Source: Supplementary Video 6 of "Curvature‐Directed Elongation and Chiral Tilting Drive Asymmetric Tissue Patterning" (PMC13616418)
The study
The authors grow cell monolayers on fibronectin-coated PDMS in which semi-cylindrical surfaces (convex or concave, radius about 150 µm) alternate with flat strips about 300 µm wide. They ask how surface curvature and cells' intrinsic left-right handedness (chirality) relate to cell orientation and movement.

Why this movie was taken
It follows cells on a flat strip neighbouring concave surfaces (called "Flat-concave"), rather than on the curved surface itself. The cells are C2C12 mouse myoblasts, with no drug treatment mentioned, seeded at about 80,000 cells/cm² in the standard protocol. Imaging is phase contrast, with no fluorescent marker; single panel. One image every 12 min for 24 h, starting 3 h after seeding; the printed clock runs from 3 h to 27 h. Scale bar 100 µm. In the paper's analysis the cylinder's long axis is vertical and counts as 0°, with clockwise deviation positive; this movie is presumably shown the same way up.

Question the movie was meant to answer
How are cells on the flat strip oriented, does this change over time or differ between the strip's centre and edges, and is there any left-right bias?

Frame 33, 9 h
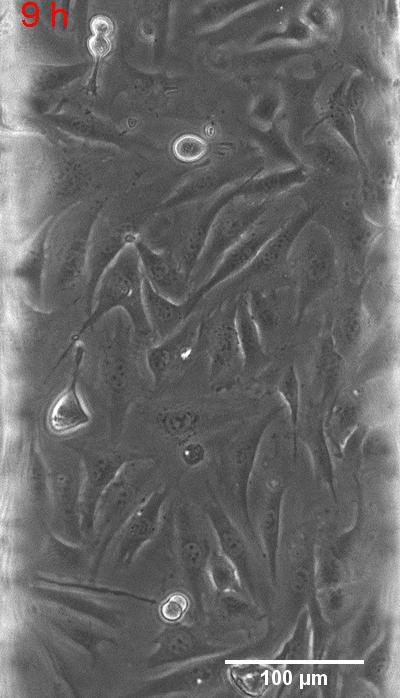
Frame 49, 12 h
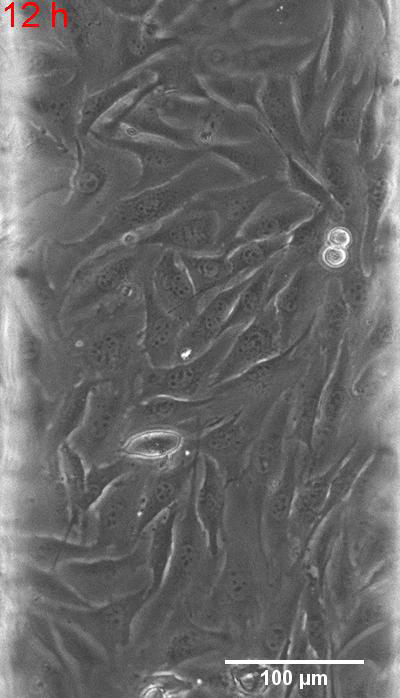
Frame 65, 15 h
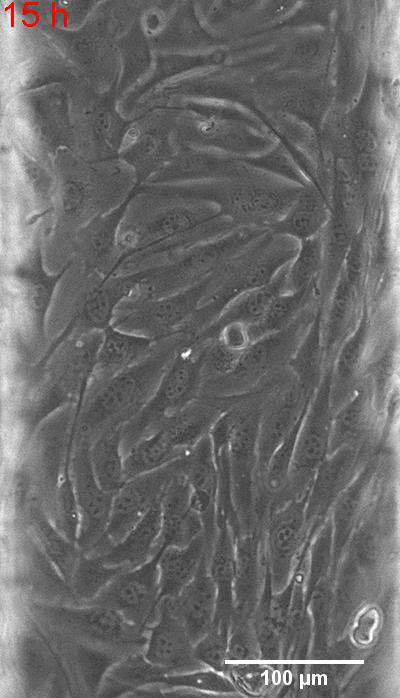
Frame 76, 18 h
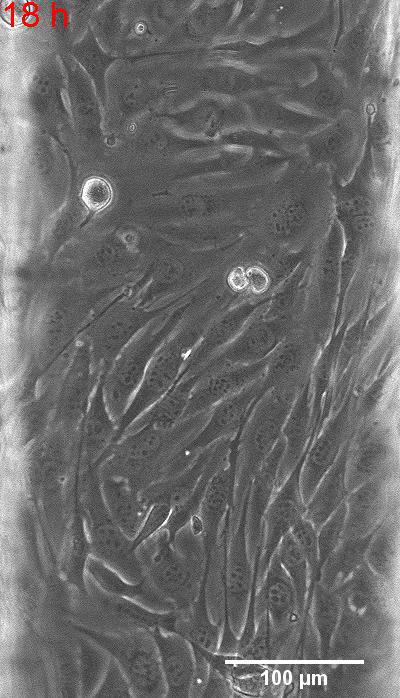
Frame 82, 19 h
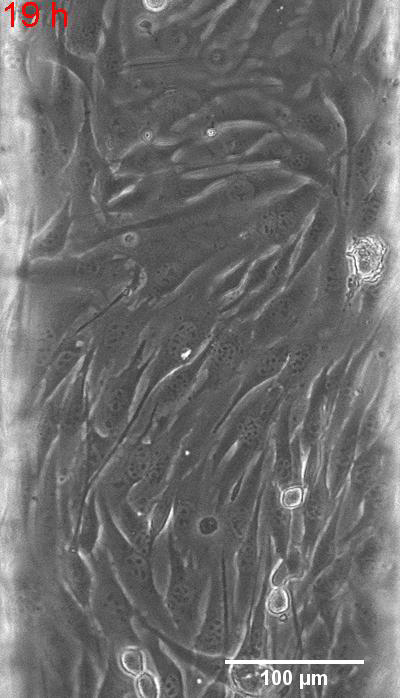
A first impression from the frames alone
The daughter on the mother's tail side respreads first, while its sister stays round. Many mothers round into a teardrop at one end of their former body, leaving a single long tail instead of symmetric fibres. In four cases the products differ in the same way. The daughter nearest the tail elongates along it while the distal sister is still a phase-bright sphere (frames 32-35, 70-73, 88-92, 94-97). The notes describe uneven respreading as set cell by cell, but tail inheritance could predict which sister goes first. Retained adhesions are known to guide spindles and respreading. The inference here is that an asymmetric tail makes sisters unequal in adhesion and polarity, so only one inherits the mother's direction. The distal sister would then be the one free to take a new direction.

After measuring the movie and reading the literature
Daughter keeping the mother's tail often flattens first
When a mouse muscle precursor cell rounds up to divide but keeps one tail stuck down, the daughter on the tail side flattened before her sister in 53 of 69 divisions scored by eye (6 went the other way, 10 were unclear), but why is untested.

No test here shows cause. The tail was not cut, adhesion and spindle tilt were not imaged, and automated scoring in the held-out cells was not significant. What follows is a pattern seen mainly by eye in C2C12 cells in four movies.

Myoblasts here often enter mitosis as a teardrop: the body rounds at one end while one process stays attached. The first reader proposed that the daughter nearest this tail respreads first. All four named divisions show that: the tail-side cell flattens along the process while her sister stays a bright sphere for about one to three more frames.

Four examples can be chosen, so rounding events were found by a detector and read as strips. In the main movie 23 tailed divisions followed the rule, 3 opposed it and 3 were unclear. The flat-convex, convex and concave movies gave 18:1:5, 7:1:0 and 5:1:2. In total 53 of 69 followed, 6 opposed and 10 were unclear, but tail and outcome were seen together. In 16 unused cells I fixed tail side first and read order later: 10 followed, 1 opposed, 4 were unclear and 1 did not visibly divide. Six of these had already cleaved in the frames used to judge the tail; without them it is 5 to 1.

Automation is less kind. Halo brightness found nothing and ran the wrong way in the held-out set, though it also misread an obvious case. A ring detector put the rounder object away from the tail in 58 of 84 divisions, against 42 of 84 across it. Yet it was not significant in the main movie alone (24/36) or the held-out set (10/15), and much the same bias was present before cleavage (61/84).

The simplest explanation is ordinary: the tail never detached, so one daughter inherits an anchored process to refill. A definition effect may contribute, since a cell with a tail never looks fully round. Spindle tilt and crowding remain open. Mothers without a single tail can also have unequal sisters. The claim that the distal sister takes a new direction is not supported: one of four did, by eye.

The nearest paper opened, PMC7614879, already reports respreading along retraction fibres and unequal sisters under Ras; PMC7619237 reports unequal daughters from elongated mothers that keep a process. What remains is the order rule in this cell type. The source paper's text and captions do not discuss division; Fig. S8 was viewed, while Fig. 4 and Fig. S7 were known by caption only.

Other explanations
1. Definition effect: the tail-side daughter looks 'spread' because she carries a tail and never looks fully round. For: she is often drop-shaped at cleavage, and the ring detector's bias predates cleavage (61/84). Against: in several cases both are bright at cleavage and she later loses the halo while her sister keeps it (frames 95-97). Likely contributes, 0.45; not separated by any measurement here.
2. Tilted spindle lifts the distal daughter, as shown for Ras-expressing cells in PMC7614879. For: the late sister is sometimes a mobile sphere (frames 29-31, 34-36). Against: does not by itself predict the side. Untested, 0.3 as a contributor.
3. Crowding or mother polarity sets the order and the tail only marks it. Untested, 0.2.
4. Reader bias, chance or halo artefact. For: the open count was not blind and the held-out automated result is null (10/15, p=0.30). Against: the named cases are unmistakable, and the held-out reading by eye and three other movies agree. 0.1.
5. Unequal daughter size or content, as in PMC7619237. Not measured, 0.1.

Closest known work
NEAREST: PMC7614879 (opened in passages), MCF10A epithelial cells. Same: daughters respread along retraction fibres that keep memory of the mother's footprint; sisters can respread unequally. Differs: inequality is driven by Ras, which severs fibres and tilts the spindle so only one daughter touches the substrate; control divisions are near symmetric (ratio <2 in 97.5%). The passages read do not relate a one-sided tail to which daughter goes first.
PMC7619237 (opened in passages), endothelial and other mesenchymal-like cells. Same: a polarised, elongated mother keeps a process through mitosis and gives unequal daughters. Differs: readout is size, fate determinants and tip or stalk state, not respreading order; endothelial cells in 2D culture rounded fully.
Abstracts only: PMC4910015, PMC7521479, PMC9106588, PMC10104879, PMC4931277; adhesion or shape memory through mitosis, no sister-order rule in the abstract.
LEFT AS NEW: only the order rule in C2C12 (tail side before cleavage tends to predict which sister flattens first). The search matched titles and abstracts of open papers, so absence is weakly shown.

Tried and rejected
Half-disc halo brightness: uninformative; missed a visible case, held-out values ran the wrong way (5/14, 4/14). Ring detector: kept as weak support only; held-out 10/15 p=0.30 and bias before cleavage 61/84. Untailed divisions as a no-asymmetry control: rejected, several show unequal sisters. Distal sister freed to take a new direction: not supported, 1 of 4 by eye. Not attempted: daughter angles, lag distribution, left-right bias, spindle tilt.

